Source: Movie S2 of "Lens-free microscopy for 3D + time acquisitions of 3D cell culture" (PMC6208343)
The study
The authors built a lens-free holographic microscope that works inside an incubator, and use it to film 3D cultures of RWPE-1 cells (immortalised, non-neoplastic human prostate epithelial cells) seeded on a Matrigel drop, over several days.

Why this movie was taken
It is a close view, from the first experiment, of three cell clusters. There is no label or treatment; the image is computed from holograms taken at many angles (inverse problem algorithm, 1.67 × 1.67 × 2.66 µm voxels, each region 0.42 × 0.42 × 0.21 mm). Two regions are side by side. Each has a large square xy view, with narrower side views to the right and below (apparently yz and xz). Colour is not a marker: in each view it codes depth along the viewing direction, blue shallowest, red deepest. Objects look stretched along z because z resolution is poor. The clock is HH:MM, apparently since the start of culture, from 67:51 to 212:45; 127 frames, on average about 1.15 h apart. Scale bar 150 µm.

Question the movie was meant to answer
What happens to the size, shape and position of individual clusters over several days?

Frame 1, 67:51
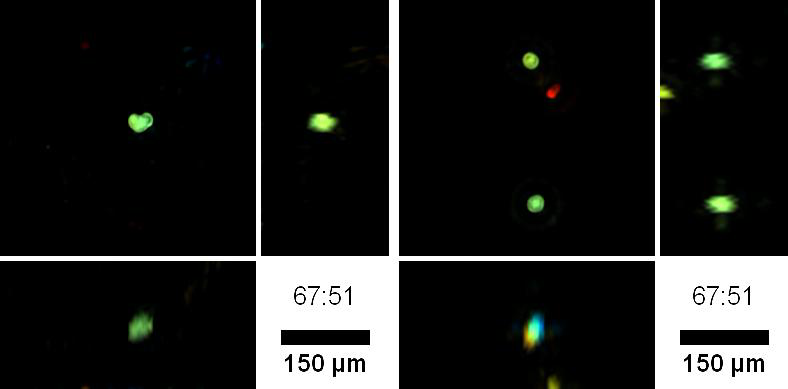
RWPE-1 cells are non-tumorigenic prostate epithelial cells, and Matrigel gives them a laminin-rich substitute for basement membrane. In such gels, single cells are known to divide into small clusters and, over about a week, organise into acini: integrins sense the matrix on the outside, cadherin junctions hold neighbours together, and polarity can eventually open a central lumen. Cells can also crawl, so clusters may move or merge as well as grow. This film follows three clusters for six days to see how division, cohesion and movement change their size, shape and position.

At nearly three days, all three are still small and compact. In one region the cluster is two-lobed, about 40 µm across, as if two cell groups are joined; they may be daughters of one founder or two neighbours that met, and one frame cannot tell. In the other region, two nearly round clusters of about 25–30 µm, probably only a handful of cells each, sit roughly 235 µm apart at similar depths. A smaller, elongated object near the upper one lies much deeper, so it is not touching it. No cluster sends out visible protrusions. The concentric rings may be diffraction, so they are not evidence of a lumen.

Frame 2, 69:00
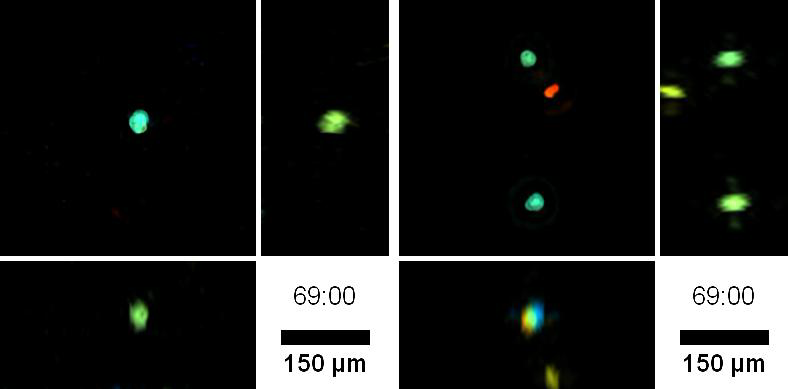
The joined cells of the two-lobed cluster rearrange within about an hour: the notch disappears, and the outline becomes a smooth oval. Its long axis, still about 40 µm, now lies across its earlier direction, while the other axis is about 31 µm. The whole group may have turned, as RWPE-1 and other epithelial clusters are known to do in Matrigel, or the cells may have pulled closer through cadherin junctions and cortical actomyosin tension. One step cannot separate these, and a lobe could be hidden along the poorly resolved depth axis. Nothing indicates growth.

The two rounder clusters keep their size and spacing. All three clusters, and the deeper object, move about 20 µm shallower together; such a shared shift points to the gel settling or swelling, or to instrument drift, rather than cells crawling. It also brings more of the deeper object into the imaged volume, so its fuller appearance is not evidence of growth.

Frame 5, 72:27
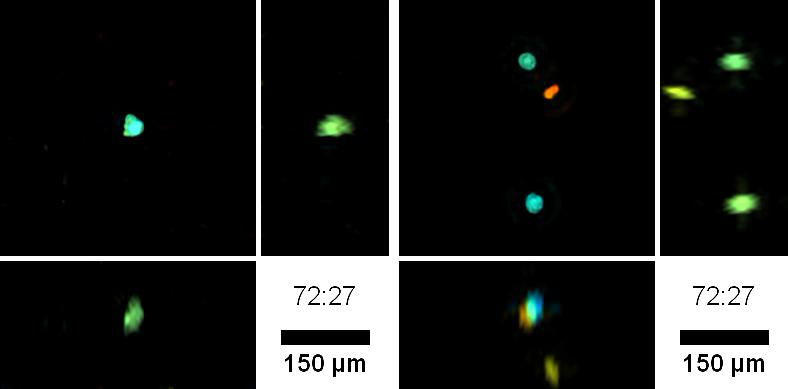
The cells of the formerly two-lobed cluster keep rearranging while staying attached to one another. Two lobes reappear by 70:09, with the long axis crosswise again and one lobe deeper than the other. The cluster then becomes roughly triangular by 71:18, and ends blunt with a bumpy edge. Because the lobes returned, the smooth oval at 69:00 was not lasting compaction; an uneven group turning in three dimensions, with cells shifting against each other, now fits better. Probably actomyosin and integrin grip on the Matrigel drive this while cadherin junctions hold the group together, though hourly frames cannot follow single cells. The cluster also moves about 13 µm sideways, but shows no clear growth.

The two rounder clusters remain compact and change little. They and the deeper object drift about another 10–13 µm shallower together, while the restless cluster shows no clear net depth change, so this drift is not uniform across both regions. Local gel deformation is possible.

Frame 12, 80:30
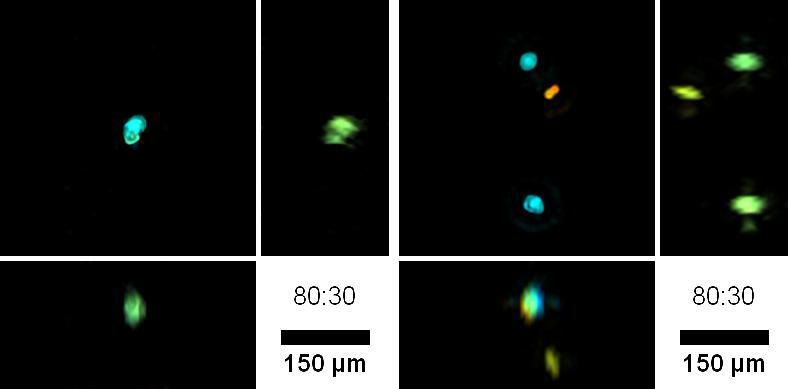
The restless cluster keeps rearranging and turning without coming apart. Its cells form a main body with a small side lobe at 73:36, gather into a compact oval by 74:45, show about three lobes at 77:03–78:12, then line up as an elongated pair by 80:30, roughly 45–50 µm long but narrower across. Adhesion therefore outlasts each arrangement, probably because cadherin junctions remodel while actomyosin and integrin traction move the cells. The greater length may be reorientation rather than growth, and the ring-like lower lobe is not proof of a lumen.

The more distant of the two rounder clusters now also changes shape: its cells form a clear notch at 77:03, then close into a compact, slightly angular group by 78:12. Division or cell shifting could do this. Its upper neighbour stays round and the deeper object keeps its outline, so the remodelling is specific to individual clusters.

All objects drift a further 10–15 µm shallower, now in both regions, which weakens my suggestion of local gel deformation.

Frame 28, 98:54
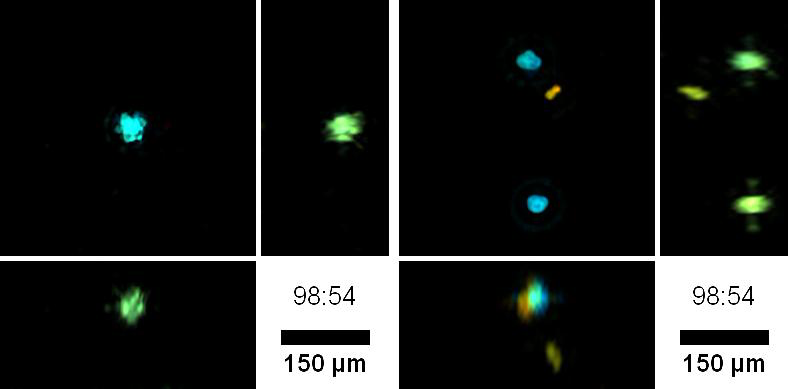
The restless cluster stops looking like a cell pair and becomes a many-lobed group. It is clearly two-lobed at 83:57, is knobbly by 89:42, gathers briefly at 93:09, and then shows many small bumps. Its length stays near 50 µm, but its width has risen from roughly 30 to nearly 50 µm, and its projected outline is about a third larger. Because the broad form persists from 89:42, division has probably added cells, though reorientation may contribute. The finest bumps seem smaller than whole cells, so they could be blebs or loosened cells, and even some cell death cannot be excluded.

The upper rounder cluster, quiet until now, becomes oval by 83:57 and turns its long axis by 86:15. From about 92:00 it is broader and uneven, reaching about 40 by 35 µm from about 30 µm, with an outline roughly 40% larger, which is the clearest hint of proliferation there. Its more distant neighbour notches again at 86:15–89:42 and recloses without net growth, so that notch was probably cell shifting rather than division. The deeper object stays in place and by 96:36 looks like two small rounded bodies side by side; it does not grow, so it is probably a quiescent cell pair, or debris.

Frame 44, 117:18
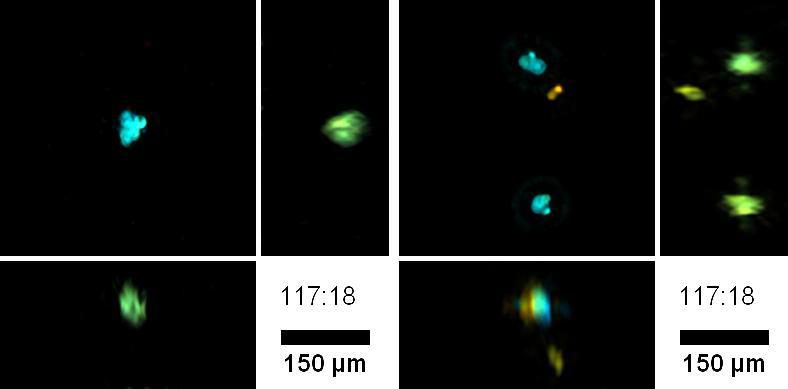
The restless cluster keeps reshuffling its lobes while staying in one piece, and its surface is now built from fewer, larger lobes. It reaches a four-lobed, cross-like form by 102:21, rearranges through 108:06–111:33, gathers at 113:51, and ends as about three rounded lobes, roughly 60 by 45 µm. The fine bumps do not persist, which weakens my suggestion of dying or loosened cells. Its projected outline ends almost the same size as at the start of this interval, so turning rather than growth explains the longer axis.

The upper cluster becomes two-lobed by 102:21 and stays so, ending near 45 by 40 µm. Its outline expands until about 110:24 and then stops, so added cells are likely, though no division is resolved. From 115:00 a small bright knob, narrower than a whole lobe, also stands out where the two lobes meet; it could be a rounded-up cell, a bleb or a cell being squeezed out.

Its distant neighbour stays nearly round until 109:15, notches at 110:24, and from 112:42 carries a small rounded body at its edge beside a notch still present at 117:18. Cell shifting, division or the rounding of one cell could make it; the notch lies at the edge, so it is not evidence of a lumen. The deeper pair hardly changes. Late in this interval objects in both regions settle about 5–13 µm deeper, reversing the earlier drift.

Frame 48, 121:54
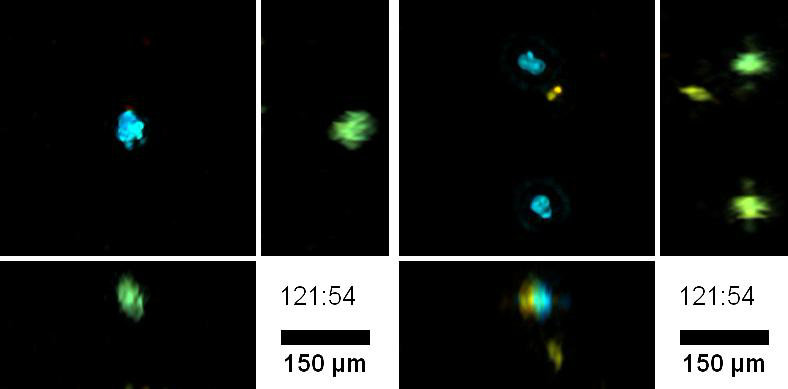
The restless cluster still reshuffles its cells from hour to hour while holding together. One lobe stretches out as a tail at 118:27 and shrinks to a small knob by 119:36. The group rounds up at 120:45, then lengthens again to about 65 by 45 µm with small bumps along its far edge. Because the rounded form lasts only one frame, I read the length as turning and lobe extension, probably driven by actomyosin against cadherin junctions, with little proven growth. The fine bumps are back, so small peripheral cells or blebs remain possible.

The distant rounder cluster begins closing its notch by 118:27 and is compact by 119:36, though the small rounded body stays at its edge. Closure without clear enlargement favours cell shifting over division for the notch itself. The upper cluster keeps its two lobes and the small knob between them, now about seven hours old, so the knob is not a passing bleb. The deeper object is unchanged.

All objects rise by roughly 10 µm in both regions, undoing the recent sinking; such a shared dip and rebound points to gel or instrument movement, not migration.

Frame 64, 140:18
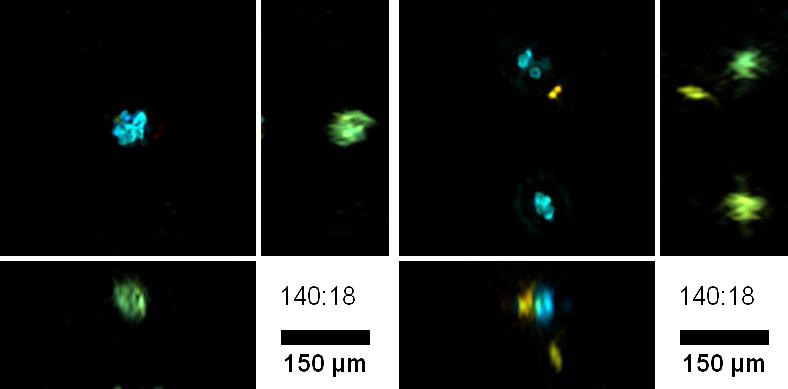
The upper cluster loses its compact form, the first clear failure of cohesion in this film. Its two lobes and knob crowd together by 127:39, then turn fainter and patchy at 129:57–131:06. By 132:15 it has resolved into an oval group that still carries the bright knob and a small, ring-edged body about 17 µm across, with a faint smudge beside them. From 133:24 these parts keep the same shapes and places through 140:18. Crawling cells would go on moving, so sudden fading followed by stillness fits death of some cells, with others rounded up and left behind, better than active dispersal; nothing here reports viability. Shedding remains possible, and thin contacts may still bridge the small gap. The ring could be one rounded cell and does not prove a lumen.

The restless cluster instead stays together through cleft, angular and star-like forms, and is now broader, about 57 by 62 µm, compatible with division. The distant cluster elongates to nearly 50 µm by about 124:12 and becomes bumpy. In the deeper pair, the dimmer body abruptly becomes as bright as its partner at 133:24 and stays so, perhaps by condensing. Objects in both regions now lie about 3–9 µm deeper.

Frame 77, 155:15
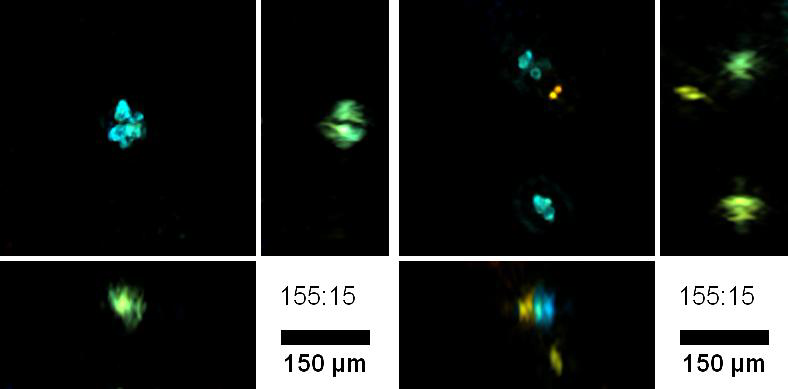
The restless cluster spreads outward into distinct lobes, so its cells now seem less tightly packed together. It keeps a compact, bumpy form at 142:36–144:54, then raises a knob at one edge by 148:21 that persists at 150:39. By 152:57 the group is star-shaped, a cleft opens behind the knob at 154:06, and by 155:15 the knob has become a broad lobe, nearly parted from the rest by a dark gap that also shows in the side view. The cluster now measures roughly 63 by 80 µm. Division may have added cells, but much of the length comes from the lobe reaching out, probably through integrin traction against cell–cell adhesion. The cleft is only about an hour old, so it may yet close, and thin cell contacts could still cross it.

The upper cluster's oval group, knob and ring-edged body keep their shapes and spacing hour after hour. This stillness argues against crawling apart and adds weight to earlier death or arrest, though shedding is not excluded. The distant cluster and deeper pair scarcely change. Everything sits about 5–7 µm deeper, again suggesting gel or instrument drift.

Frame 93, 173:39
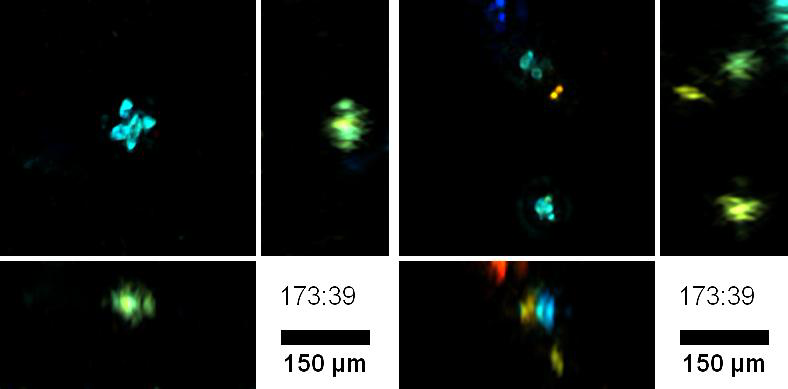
The restless cluster keeps loosening into separate arms, so its cells probably now pull on the Matrigel more than they pack against each other. The lobe beyond the new cleft stays out in every frame, so that opening was lasting. A second arm reaches sideways at 158:42, draws back by 161:00, and reaches out again from 171:21, leaving several angular lobes around dark clefts, about 76 by 85 µm. The group has not broken up, and its projected outline has hardly enlarged since 155:15, so the new length is spreading rather than growth.

A chain of rounded cells begins to show at the shallow face of the second region, faint at 161:00 and distinct by 165:36, roughly 100 µm sideways from the upper cluster. The wider view of this culture (Movie S1) shows that the chain already lay beside the upper cluster by 155:15, just above the volume seen here, after growing along a line during the preceding day. What appears is therefore mostly its lowest part coming into the imaged volume, through cells piling downward or the gel having settled, rather than cells just arriving.

The distant cluster has drawn in by 161:00 to about 32 by 41 µm, bearing a small knob, perhaps a rounded cell or bleb. The upper cluster's parts and the deeper pair stay put.

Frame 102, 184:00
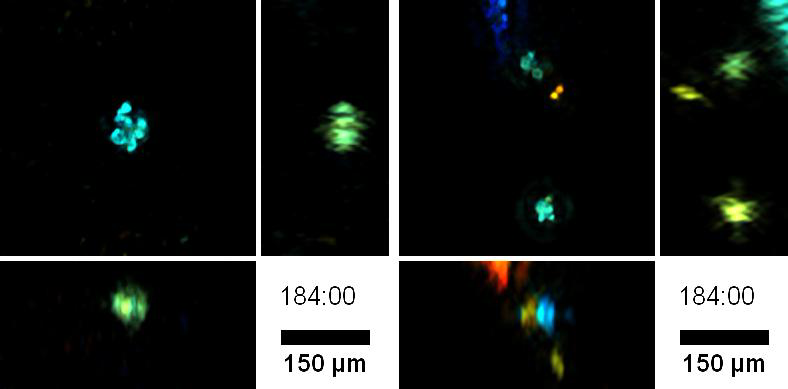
The restless cluster stops spreading and draws back together, so its cells probably pull on each other again through cortical actomyosin and cadherin junctions. The sideways arm shortens over several hours. By 181:42–184:00 the angular arms have become rounded lobes bunched around a dark middle, and the width falls from about 76 to 61 µm while the length stays near 83 µm. This weakens my reading that grip on the Matrigel had overtaken cohesion. The dark middle connects with clefts between lobes, so it is not evidence of a sealed lumen; in such gels, acinus formation would need polarised cells around one.

The shallow chain of cells lengthens in view, with faint material ahead of it from 177:06 and a broken strand almost 100 µm long by 184:00. In the wider view (Movie S1) its leading cells do move on, by about 35 µm in these ten hours, or roughly 3 µm per hour, probably by following one another along the gel. But the chain there already extends about 200 µm into this region, so much of the lengthening here is its lower side sinking into the imaged volume; the other objects sink about 4–7 µm meanwhile. The chain passes beside the upper cluster but much shallower, without contact.

The upper cluster's parts stay in place, the distant cluster becomes slightly bumpier, and the deeper pair is unchanged.

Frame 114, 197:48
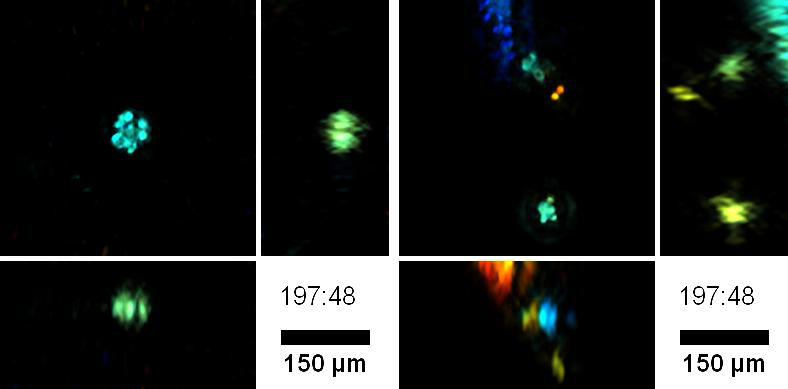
The restless cluster now pulls its lobes in further and then quiets down, a marked change from its earlier hourly reshuffling. A protruding lobe still stands out at 188:36, but it is drawn in by 190:54, and the cluster's length falls from about 83 to 71 µm while its width stays near 64 µm. From then its rounded lobes, probably single cells or small cell groups, keep almost the same places around a dimmer middle. It is the last of the three to quieten: the distant cluster has hardly changed since about 176:00, and the upper one since about 133:24. Maturing adhesion, crowding, a firmer hold on the matrix or declining culture health could each slow them, and the shared trend makes a cause private to this cluster less likely. Open clefts remain between lobes and the middle is not empty, so this is not evidence of a lumen.

The shallow chain's visible end moves roughly 35 µm and the strand broadens into many spots beside the upper cluster, still shallower and without visible contact. The wider view (Movie S1) shows its true front gaining only about 10 µm, so most of this change is more of the chain sinking into the imaged volume, where all objects settle about 3–5 µm deeper; some downward piling of cells is possible.

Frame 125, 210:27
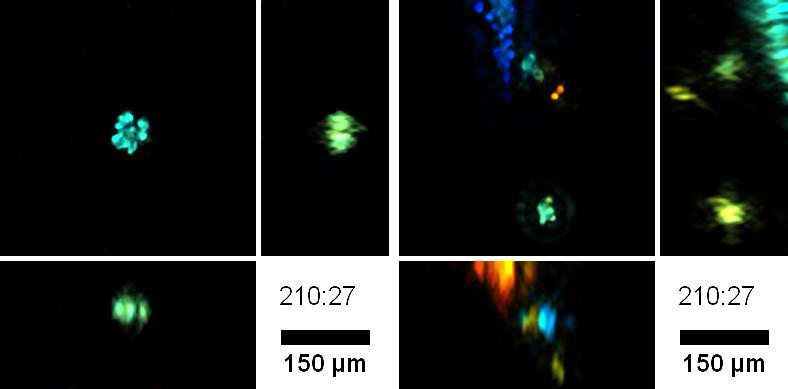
The restless cluster has settled into a slow phase. For almost 20 hours since 190:54, its rounded lobes have kept nearly the same places, still around 70 by 64 µm, with only small shifts such as a slightly wider cleft beside one lobe. The lobes do not scatter or fragment, so overt death looks unlikely, though failing health could still slow them. Its lobed form need not be abnormal: in another RWPE-1 Matrigel culture, about 30% of structures were normal acini after nine days, and notched spheres were at least as common [PMC6214133]. The open clefts here give no sign of a sealed lumen.

The shallow chain's visible end moves roughly 25–30 µm further and resolves into rounded bodies about 15 µm across, which fits cells better than fragments. In the wider view (Movie S1) its front scarcely moves over the same hours, so this is mainly the chain coming further into the imaged volume, as the older groups sink about 3–6 µm in both regions. The collective migration that built the chain has therefore nearly stopped, in step with the quieter clusters. It still shows no contact with the upper cluster, and the older groups otherwise scarcely change.

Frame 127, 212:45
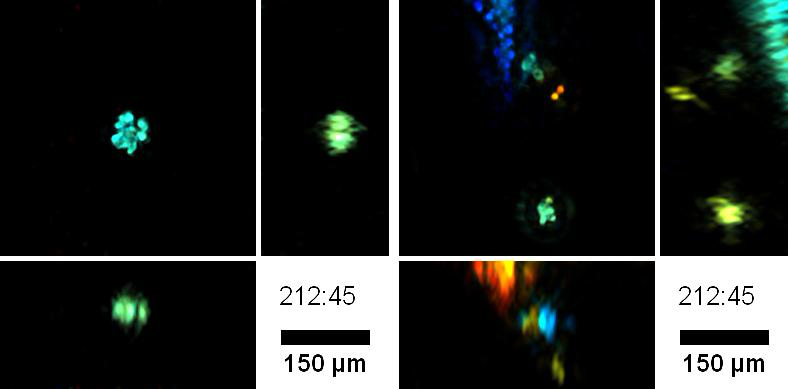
The system scarcely changes over these last two hours. The restless cluster's cells keep their rounded lobes in nearly the same places, about 70 by 64 µm, so its quiet phase now spans almost 22 hours. Its clefts stay open, so the film ends without evidence of a sealed lumen. Stable adhesion or declining health could both explain the slowing. The shallow chain shows no clear further advance beyond faint material near the upper cluster.

Over six days the three clusters diverged in form but all quietened. The restless one grew from about 40 µm, its projected outline nearly tripling by 155:15 and then levelling off, probably by division plus spreading, while turning and reshuffling without breaking up. The upper one enlarged, then separated near 132:15 into parts that have not moved apart or rejoined, probably with some cell death. The distant one enlarged modestly to roughly 35 by 47 µm, mostly before 125:00. The deeper pair hardly changed. Shared depth shifts were probably gel or instrument drift, and the shallow chain entered view largely because of such sinking, so its arrival here is not by itself a measure of migration.

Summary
RWPE-1 cells grip Matrigel through integrins and each other through cadherin junctions, while actomyosin pulls on both. Division, cohesion and movement together shape each cluster; the molecules are known from other work and not labelled here.

At 67:51 the three clusters were compact and about 25–40 µm across. The restless one kept turning and rearranging without breaking up, gained width by 98:54, spread into arms around 155:15–173:39, then drew in by 184:00–190:54. From 190:54 its lobes nearly stopped moving. The upper cluster became two-lobed, turned faint and patchy near 131:06, and from 132:15 consisted of separate parts that then kept still; partial death fits this best but is not reported by any marker. The distant cluster notched and closed repeatedly, lengthened modestly, and also became still by about 176:00. A deeper pair stayed small.

From 161:00 a shallow chain of rounded cells came into view in the second region. The wider view (Movie S1) shows it had already formed beside the upper cluster, just above this volume, and mostly sank into view. No lumen could be shown, and no individual division was resolved.

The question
The movie answers this partly. Outlines are clear: the restless cluster went from about 40 µm to 70 by 64 µm (67:51, 212:45), peaking near 76 by 85 µm at 173:39. Its projected outline nearly tripled by 155:15 and then levelled off, so the later peak in length was spreading. The distant cluster went from nearly 30 to about 35 by 47 µm, mostly before 125:00. The upper one enlarged until about 110:00, then separated (132:15). Shapes changed from smooth to lobed.

The restless and distant clusters ended roughly 20–25 µm sideways from their starting positions, while the upper–distant spacing stayed near 240 µm. Objects rose together early (67:51 to 80:30), then sank about 20–35 µm together from 121:54 to the end, probably through gel or instrument drift. Cell number, true volume and lumen formation remain unanswered, given hourly frames, no labels and poor depth resolution.

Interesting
All three clusters quietened, the upper one first and the restless one last, and the whole culture changes less from hour to hour as time passes (Movie S1). That points to a shared cause: maturation, crowding or failing health. The slowing is clear; its cause is not. Nuclear and E-cadherin reporters with a viability dye, followed by polarity and laminin staining, could separate these, as could a medium change.

The upper cluster lost its compact form while the restless one, in the same culture, stayed whole. The sudden fading and the stillness afterwards suggest partial death; weaker adhesion or shedding remain possible. I am confident that parts became distinct, but not that every contact broke. Membrane and caspase reporters at minute intervals would test this, and E-cadherin blocking would show whether weaker adhesion is enough.

The shallow chain is a warning about small imaged volumes. Its visible end advanced for two days, yet in the wider view its front had already passed the upper cluster, slowed to under 1 µm per hour after 184:00, and nearly stopped by 197:48. The chain did grow earlier, probably by cells following one another, but its late progress here was mainly sinking. Nuclear tracking with matrix-embedded beads, with and without myosin or proliferation inhibitors, would separate crawling, division and drift.

